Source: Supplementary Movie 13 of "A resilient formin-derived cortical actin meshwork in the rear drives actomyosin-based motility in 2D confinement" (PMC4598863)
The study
The authors ask which actin-assembly proteins help build the actin cortex of moving Dictyostelium discoideum amoebae, and what formin A (ForA), an actin-nucleating and elongating protein, does in cells moving freely or squeezed in a thin space.

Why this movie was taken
It shows the contractile machinery in a cell without ForA (forA- knockout) under compression; a companion movie shows wild-type-derived cells treated the same way. The cell expresses myosin II heavy chain fused to GFP and lies in buffer on a glass-bottom dish, flattened under a sheet of agar (2D confinement). Left panel: GFP-myosin II fluorescence (green, confocal, 488 nm excitation). Right panel: the same field in pseudo-phase contrast. The printed clock is min:s and runs from 00:00 to 14:22 over 86 frames, so about 10 s per frame (worked out from the clock, not stated). Scale bar 10 µm.

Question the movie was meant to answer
In a compressed cell lacking ForA, where is myosin II over time, and how do the cell's outline and movement behave?

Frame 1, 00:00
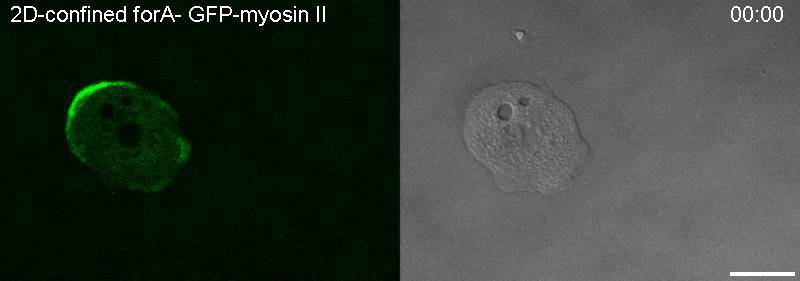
This Dictyostelium amoeba moves by coupling two activities: actin polymerisation pushes the membrane out at the front, while myosin II, assembled into bipolar filaments, pulls on the cortical actin at the rear and sides. That pull generates tension and pressure, so the cortex under the membrane has to be strong enough to hold. Formin A normally nucleates and elongates actin filaments, and this cell lacks it. Squeezing it under agar tests whether the remaining cortex can bear the contractile load. In other work, compression itself recruits myosin II to the Dictyostelium cortex.

The cell is already flattened, roughly 18 µm across, and its myosin II is polarised. GFP-myosin II forms a strong, continuous crescent along the margin nearest the two vacuoles, probably the contractile rear, with a dimmer pool throughout the cytoplasm. The larger round area that excludes myosin, with no matching vacuole in phase contrast, is probably the nucleus. On the opposite side the outline is scalloped. A small bulge there carries a weaker myosin patch, and a fainter band lines another part of this margin. The bulge could be a bleb whose cortex is re-forming and recruiting myosin, or a retracting pseudopod; one frame cannot separate these, or show which way the cell is travelling.

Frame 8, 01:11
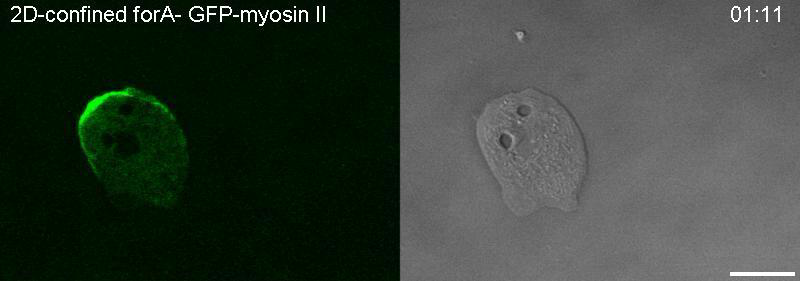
The rear cortex fails to hold the membrane, and the cell blebs at its own contractile pole. By 00:10 the membrane has bulged outward over the myosin crescent, which stays behind as a sharp inner arc. That separation argues for pressure-driven detachment rather than an actin-driven pseudopod. By 00:20 myosin II marks the bleb rim, probably on newly assembled cortex, and by 00:40 rim and arc have merged into a thick wedge, which then thins as the margin draws in. Loss of ForA may weaken this cortex, but one mutant cell cannot prove it.

The side bulge also flattens after its myosin patch sharpens, consistent with contraction. At the opposite pole a brief myosin band fades as myosin-poor lobes advance, so the cell elongates and shifts a few micrometres that way, confirming the crescent as its rear.

The larger original vacuole vanishes between 00:50 and 01:00, probably a contractile vacuole discharging, while another has grown beside the nucleus.

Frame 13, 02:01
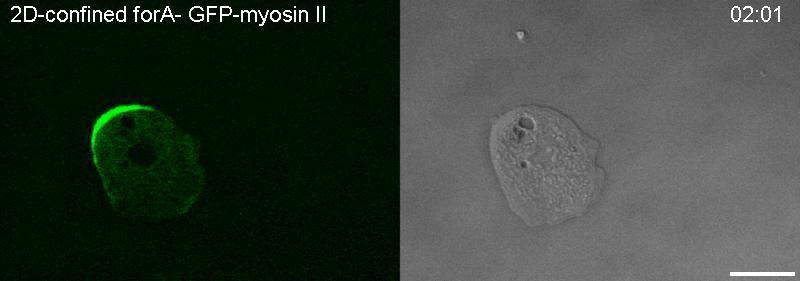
The cell repairs its rear cortex and consolidates it into one contractile cap. A second small bleb sits at the edge of the crescent at 01:11, with a strong inner myosin arc beneath a faint outer rim. By 01:31 the two layers have nearly merged, and by 01:51 myosin II forms a thick, smooth crescent, so even without ForA this cortex can reseal within tens of seconds. Filament recruitment and cortical contraction probably both contribute.

Myosin II also withdraws from the shoulder beside the crescent, and the adjoining flank pushes out small, myosin-poor bulges, clearest at 01:31 and 02:01. These could be blebs or actin-driven protrusions. Meanwhile the forked front fills into a broad margin and the rear draws in by 2–3 µm, so the cell advances, veering toward that flank.

The vacuole beside the nucleus collapses between 01:41 and 01:51, leaving a small remnant, again consistent with contractile-vacuole discharge.

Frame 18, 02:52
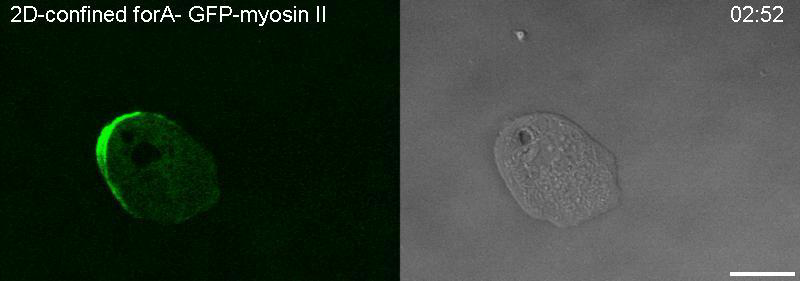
The rear cortex gives way and repairs itself again, and the contractile domain then spreads along one flank. By 02:22 a bleb has lifted over the crescent, which persists as a sharp inner arc. Myosin II lines its rim by 02:32, and by 02:52 rim and arc have largely fused into a thick wedge. This roughly repeats the timing of the first bleb, so without ForA the weakness recurs at the contractile pole, yet resealing still works.

A separate myosin patch farther along that flank, visible from 02:11, strengthens and joins the crescent by 02:32–02:42. New filament assembly or cortical flow could link them. The cell extends by about 2 µm on the opposite side, continuing its veer. There, faint myosin bands appear briefly at 02:22–02:32, then fade as the notch between two lobes fills, leaving a smoother oval outline. Contraction and filling from within could both contribute.

The small vacuole remnant beside the nucleus disappears by 02:22.

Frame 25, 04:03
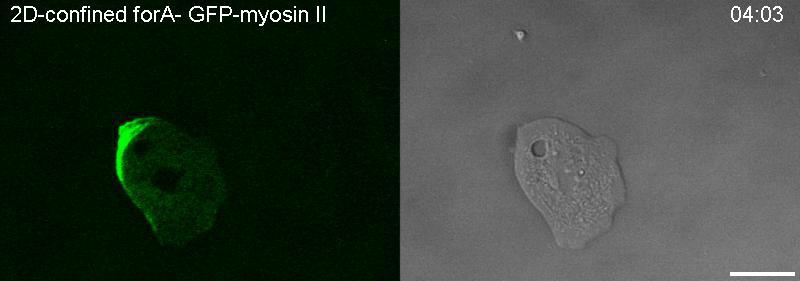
The cell seals its rear cortex, then tears it beside the seal, and the tear reopens while it is being mended. Until 03:12 myosin II forms one compact crescent. By 03:23 the membrane has lifted off over the crescent's end, leaving a sharp inner arc, with a fainter, diffuse GFP-myosin filling and only a thin line on part of the rim. By 03:33 myosin II lines the rim and a mesh behind it. As that mesh packs against the arc at 03:43, a fresh, dim bulge lies outside it, and again at 03:53, so the membrane probably detached more than once. By 04:03 the layers have packed into a pointed, myosin-rich cap. Sealing the site takes roughly 40 s, but this includes the repeated lifting; each layer gains myosin within about 10–20 s without ForA.

Locomotion continues throughout. From 03:02 a myosin-poor lobe grows at the front and the rear draws in, each by about 3 µm, while the nucleus moves forward. The myosin-lined flank behind the lobe straightens and then becomes slightly concave, consistent with tension along it. The opposite side gains a small, myosin-poor shoulder late on, of unclear origin.

A vacuole beside the crescent enlarges without discharging, probably a contractile vacuole refilling.

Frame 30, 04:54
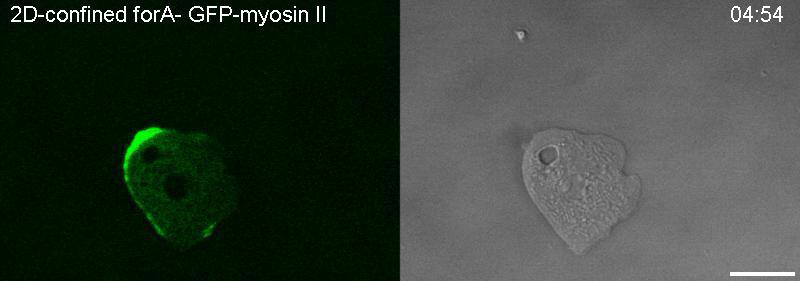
The rear cortex goes through another tear and repair, this time without visible reopening. Myosin II first compacts into a smooth cap at 04:13. By 04:23 a bleb has lifted over one end of it, holding only diffuse GFP-myosin outside a sharp inner arc. Myosin marks the rim and strands behind it by 04:34, and by 04:44 these have fused into a solid wedge that then draws in. Resealing takes about 20 s, against roughly 40 s at the previous site, where the membrane lifted again during repair. Repeated detachment probably accounts for much of that difference, though bleb size or local tension may also matter.

The cell is also redirecting its advance. The former front lobe tapers to a point as a separate myosin streak strengthens on one side from 04:13 and a patch consolidates on the other by 04:54, probably squeezing it or blocking its spread. Meanwhile the myosin-poor shoulder grows into a broad lobe, and a second lobe beyond a notch extends about 2 µm; actin-driven growth and blebbing both remain possible.

The vacuole still has not discharged.

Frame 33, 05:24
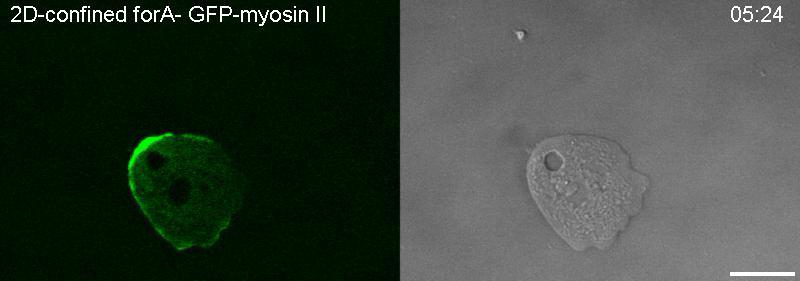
The rear cortex now holds, while the cell converts its former front into contractile margin. The myosin II cap thins slightly and draws in by under 1 µm, with no new bleb lifting over it, so a cortex without ForA can bear its load for at least these 30 s.

Myosin also spreads to new places. From 05:04 a band sharpens along the flank beyond the cap, separated from it by a gap, which suggests local filament assembly rather than simple extension of the cap. At the old front lobe, the pointed tip blunts and small bulges appear beside it. The patch there becomes diffuse, then by 05:24 thin myosin lines follow the indented margin and tip. This fits withdrawal of an abandoned pseudopod, or myosin recruitment to small blebs.

The notch between the two newer lobes largely fills by 05:04, and this myosin-poor, scalloped edge advances about 1 µm, confirming the redirected front. The vacuole remains undischarged.

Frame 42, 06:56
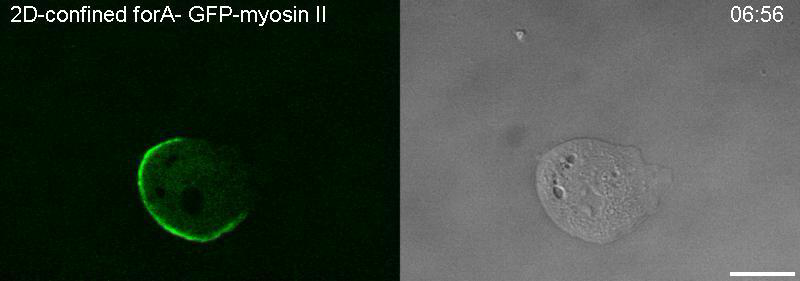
The cell absorbs its abandoned front and spreads its contractile cortex into one long arc, clearly separated from a myosin-poor front. By 05:55 the old pointed tip has rounded off, and myosin II lines that margin, continuous with the rear band. This favours withdrawal of the old pseudopod. On the other flank the separate band fades, so contractile cortex is lost there.

The rear's quiet spell ends at 06:05, when a small bleb lifts off the cap, with faint GFP-myosin outside a sharp inner arc. By 06:15, about 10 s later, myosin II already fills it as a bright wedge, which shrinks into a thin, even crescent by 06:46. A small tear is therefore refilled very quickly even without ForA. Filament disassembly or cortical flow could both spread the myosin; more even tension might then reduce local tearing.

The front extends a narrow, granule-free lobe by 06:56, advancing about 3 µm while the rear follows by 1–2 µm. Its origin, actin-driven or bleb, remains unclear.

The large vacuole disappears between 06:15 and 06:25, leaving smaller vacuoles nearby, consistent with discharge, though fragmentation is possible.

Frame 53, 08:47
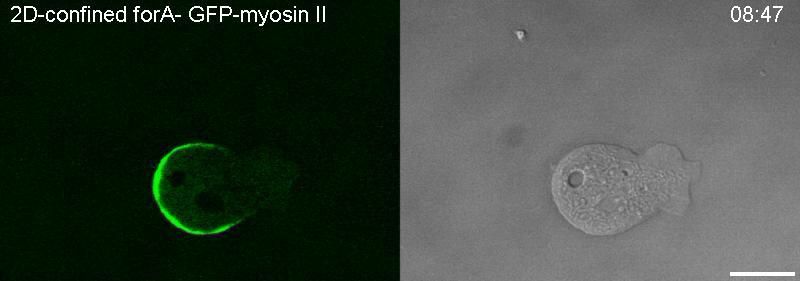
The cell now settles into sustained, polarised movement, with one contractile cup behind and one broad pseudopod in front. The myosin II arc stays continuous and thickens at the rear pole, with no bleb visible over it for nearly two minutes, so a cortex without ForA can carry load for much longer than the earlier tears suggested. Spreading tension over a long arc could protect it. Pressure escaping through the front might help, but it cannot be sufficient, because the rear also tore at 02:22 and 03:23 while the front was advancing.

From 07:36 to 08:07 myosin II also returns along the flank where it had faded, so both sides are now lined up to a neck where the lobe begins. The body narrows by about 2 µm as the lobe widens and granules move into it, consistent with contraction driving cytoplasm forward. The myosin-poor lobe advances about 4 µm, the rear about 2 µm. Its steady, fan-like spread favours actin-driven growth, though pressure may help.

The nucleus elongates, and the small rear vacuoles give way to one round, growing vacuole, probably by fusion and refilling.

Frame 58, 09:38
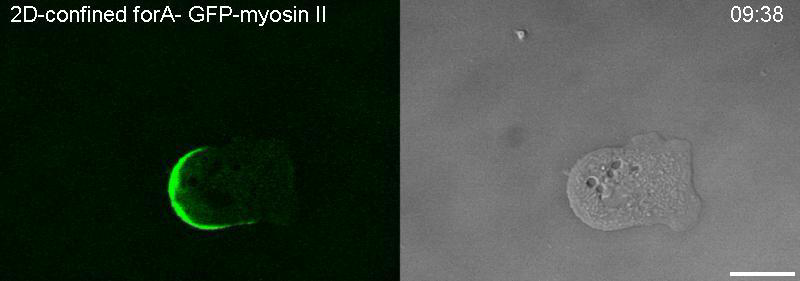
The cell keeps contracting from behind while its front stalls and broadens. The rear draws in by about 2 µm and the body narrows by roughly 1 µm, yet the leading margin makes almost no net advance. Granules fill the pseudopod, which widens until the neck largely disappears, so cytoplasm pushed forward probably goes into breadth rather than distance.

From 08:57 to 09:28 a small myosin II patch sits in the indentation of the leading edge, then fades by 09:38. It may mark brief local retraction or cortical reinforcement at the notch, contributing to the stall.

The contractile cup becomes asymmetric: myosin withdraws from one flank, where the front spreads sideways, while thinning forward along the other. The cup stays thick at the rear pole with no visible bleb, extending the quiet spell without ForA.

The rear vacuole gives way to several smaller ones between 09:28 and 09:38; fragmentation or discharge followed by refilling could explain this.

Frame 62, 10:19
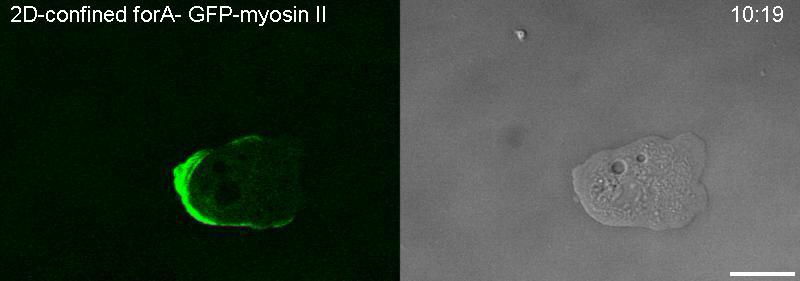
The rear cortex tears again, ending a quiet spell of more than three minutes. At 09:48 a scalloped bleb has lifted off over one end of the contractile cup, filled with diffuse GFP-myosin, while the old arc stays sharp beneath it. By 09:58 myosin II lines the rim and several nested strands inside, suggesting cortex built in steps as the membrane detached more than once. These strands pack together by 10:09 and form a bright wedge by 10:19, though an inner strand remains separate, so repair is nearly but not fully complete after about 30 s. The tear follows the stalled front, but earlier tears at 02:22 and 03:23 came while the front was advancing, so a stall is not needed to tear this cortex; the timing here may be coincidence.

Myosin also assembles on the flank beyond the bleb, across a gap, from 09:58, and lines the opposite front corner by 10:19. That corner rounds off, while the other front lobe extends about 2 µm, so the cell probably starts steering toward it. The myosin patch at the leading-edge indentation reappears at 09:48–09:58 and fades again.

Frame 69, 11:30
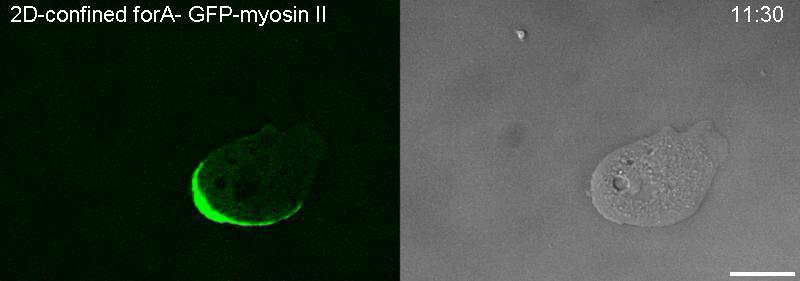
The rear cortex finishes one repair, then tears where it had not just been rebuilt. By 10:29 the last inner strand packs into the myosin II wedge, but at 10:39 a broad bleb lifts off beside it, over the thinner part of the cup. The old arc stays sharp and holds granules back, so the detached cortex probably acts as a sieve. GFP-myosin inside the bleb looks brighter than in the cell body, perhaps released from the old cortex or already assembling. By 10:49 it forms a mesh and rim, and by 11:09 a solid wedge, which smooths by 11:30. Repair again takes about 30 s without ForA.

The cell also completes its turn. Myosin fades from the flank leading to the favoured lobe, but keeps lining the opposite flank and old front corner, which rounds off. The myosin-poor lobe narrows and advances about 3 µm, and the rear follows similarly, supporting the predicted steering.

The larger vacuole shrinks by 10:29; by 11:09 a round one lies beside the nucleus, consistent with another contractile-vacuole cycle.

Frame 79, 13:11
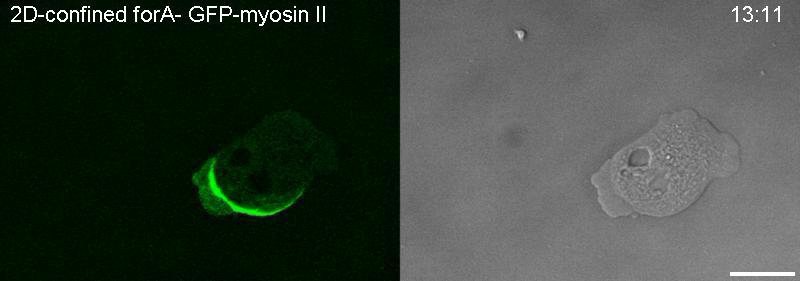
The rear cortex tears at two neighbouring sites, and one of them tears again while being rebuilt. By 11:40 a small bleb has lifted off one side of the cup, and by 12:00 it is a solid myosin II wedge. By 11:50 a large bleb full of diffuse GFP-myosin, several times brighter than the cell body, has lifted beside it. Myosin II packs it into a thick mesh by 12:00, but by 12:10 a dim new layer has lifted outside that mesh. It bulges at one corner by 12:20, and the whole packs down only by 12:41–12:51. First filling therefore takes 10–20 s at both sites; repeated detachment probably makes the large one slower to settle. By 13:11 another broad bleb spans the indentation between the two wedges, perhaps a weak join. The old arc sits about 3 µm forward, but the bleb pushes the outer margin back, cancelling much of the rear's retraction there.

Near the front, a myosin band appears at 11:40 on the flank where a small bulge stood at 11:30, and fades by 12:00. Myosin II then marks the narrowed tip at 12:00–12:20 and is gone by 12:41, probably braking it briefly. The front broadens into two myosin-poor lobes, with a net advance of only about 1 µm.

Two vacuoles persist to 13:01 as one grows; by 13:11 one larger vacuole and a small remnant remain, suggesting fusion, or discharge of one while the other swelled.

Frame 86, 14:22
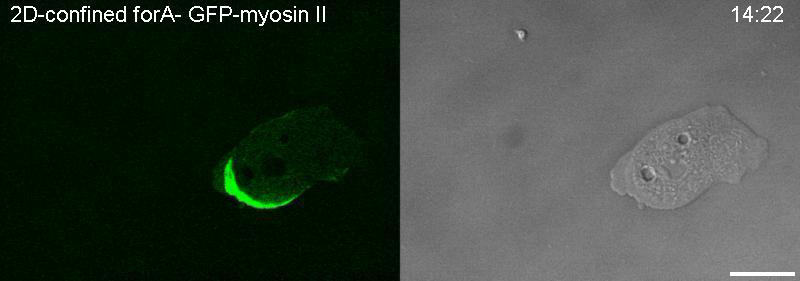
The rear cortex repairs two tears, and the freshly rebuilt cortex then tears again. Myosin II turns the broad bleb into a rim and mesh by 13:21, a nearly solid wedge by 13:32 and a smooth cap by 13:52. Another bleb already carries myosin strands at 14:02, packs down by 14:12–14:22, and is immediately overlain by a new bleb holding only faint, diffuse GFP-myosin. Fresh repair therefore gives no lasting protection: the new cortex is probably still poorly anchored to the membrane, or contracts strongly enough to detach. The movie ends with this tear open, and one mutant cell alone cannot show that missing ForA causes the fragility.

The tears do not slow the cell: it moves at about 3 µm per minute, among its fastest stretches, the front gaining about 4 µm and the rear margin about 3 µm. A myosin band on the flank behind the front from 13:21 fades by 14:02, as the nearby myosin-poor margin spreads into angular lobes.

The large vacuole shrinks by 13:42 and is gone by 13:52, consistent with discharge, leaving two smaller ones; the rear one then enlarges.

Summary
This amoeba moves by contracting at its rear while a myosin-poor front spreads, and without ForA its contractile rear repeatedly loses its grip on the membrane. Myosin II marks the rear as a crescent at 00:00. Blebs then lift over it, from 00:10 to 04:23, leaving the old cortex as a sharp inner arc. Myosin II appears on the bleb rim and in nested strands, which pack into a wedge, usually within 10–40 s; the slower sites lift again during repair (03:43, 12:10).

The cell redirects its front from about 04:50, and the abandoned pseudopod becomes myosin-lined by 05:55. After a small bleb at 06:05, myosin II spreads into one long arc by 06:56. The rear then shows no new bleb until 09:48, while a pseudopod advances and later stalls. Tearing then resumes, at 09:48, 10:39, 11:40–11:50, 13:11 and 14:02, with one bleb still open at 14:22. Even so, the cell ends about 25 µm from its start after a path of about 29 µm, roughly 2 µm per minute, so fragile cortex does not stop locomotion.

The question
Myosin II stays concentrated at the rear cortex (00:00, 06:56, 10:19), extends at times along the flanks, and reaches the front only briefly (00:50, 09:18, 12:20). The outline is smooth when the rear cortex holds (06:56) and bulges outside it when it fails (00:10, 03:23, 10:39, 11:50, 14:22). The cell remains polarised and moves persistently, changing course around 04:50 and 10:20.

The movie answers the descriptive question clearly for this cell, but only partly what ForA does, with no actin or membrane marker. In the companion movie a compressed wild-type-derived cell also caps its rear with myosin II, yet raises mainly small nubs about 1 µm high there, with no broad bleb over a detached arc, and travels about 39 µm in 15 min. That contrast fits a rear cortex weakened by loss of ForA, and in other work ForA, ForE and ForH gather at the rear to withstand contractility [PMC11524191]. With one cell per strain, it remains support rather than proof.

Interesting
First, the longest bleb-free spell (06:15–09:38) coincides with a long, even myosin II arc, so spreading tension may protect the rear. Venting pressure through an advancing front does not explain it: the front had gained about 2–3 µm in the 40 s before the tears at 10:39, 11:40 and 14:02. Confidence is low, from one episode; relating local myosin density and cortical tension to bleb sites in many cells would test it.

Second, old cortex under a bleb holds back granules while GFP-myosin fills the bleb, from about twice (03:23, 04:23) to over five times (10:39, 11:50) the displayed cell-body signal. The detached cortex may act as a sieve and release myosin, or myosin may already be assembling on new cortex. Confidence is high for the enrichment, moderate for the sieve and low for release; inert fluorescent tracers of graded size and photoconverted myosin would test each.

Third, freshly rebuilt cortex can tear at once (12:10, 14:22), so poor membrane anchoring or early overcontraction may limit repair. In other work, myosin II builds up in the Dictyostelium cortex just before blebs start [PMC9037949]. Confidence is moderate for the event and low for its cause; imaging actin, membrane and linker proteins, with and without ForA or reduced myosin activity, would separate these.

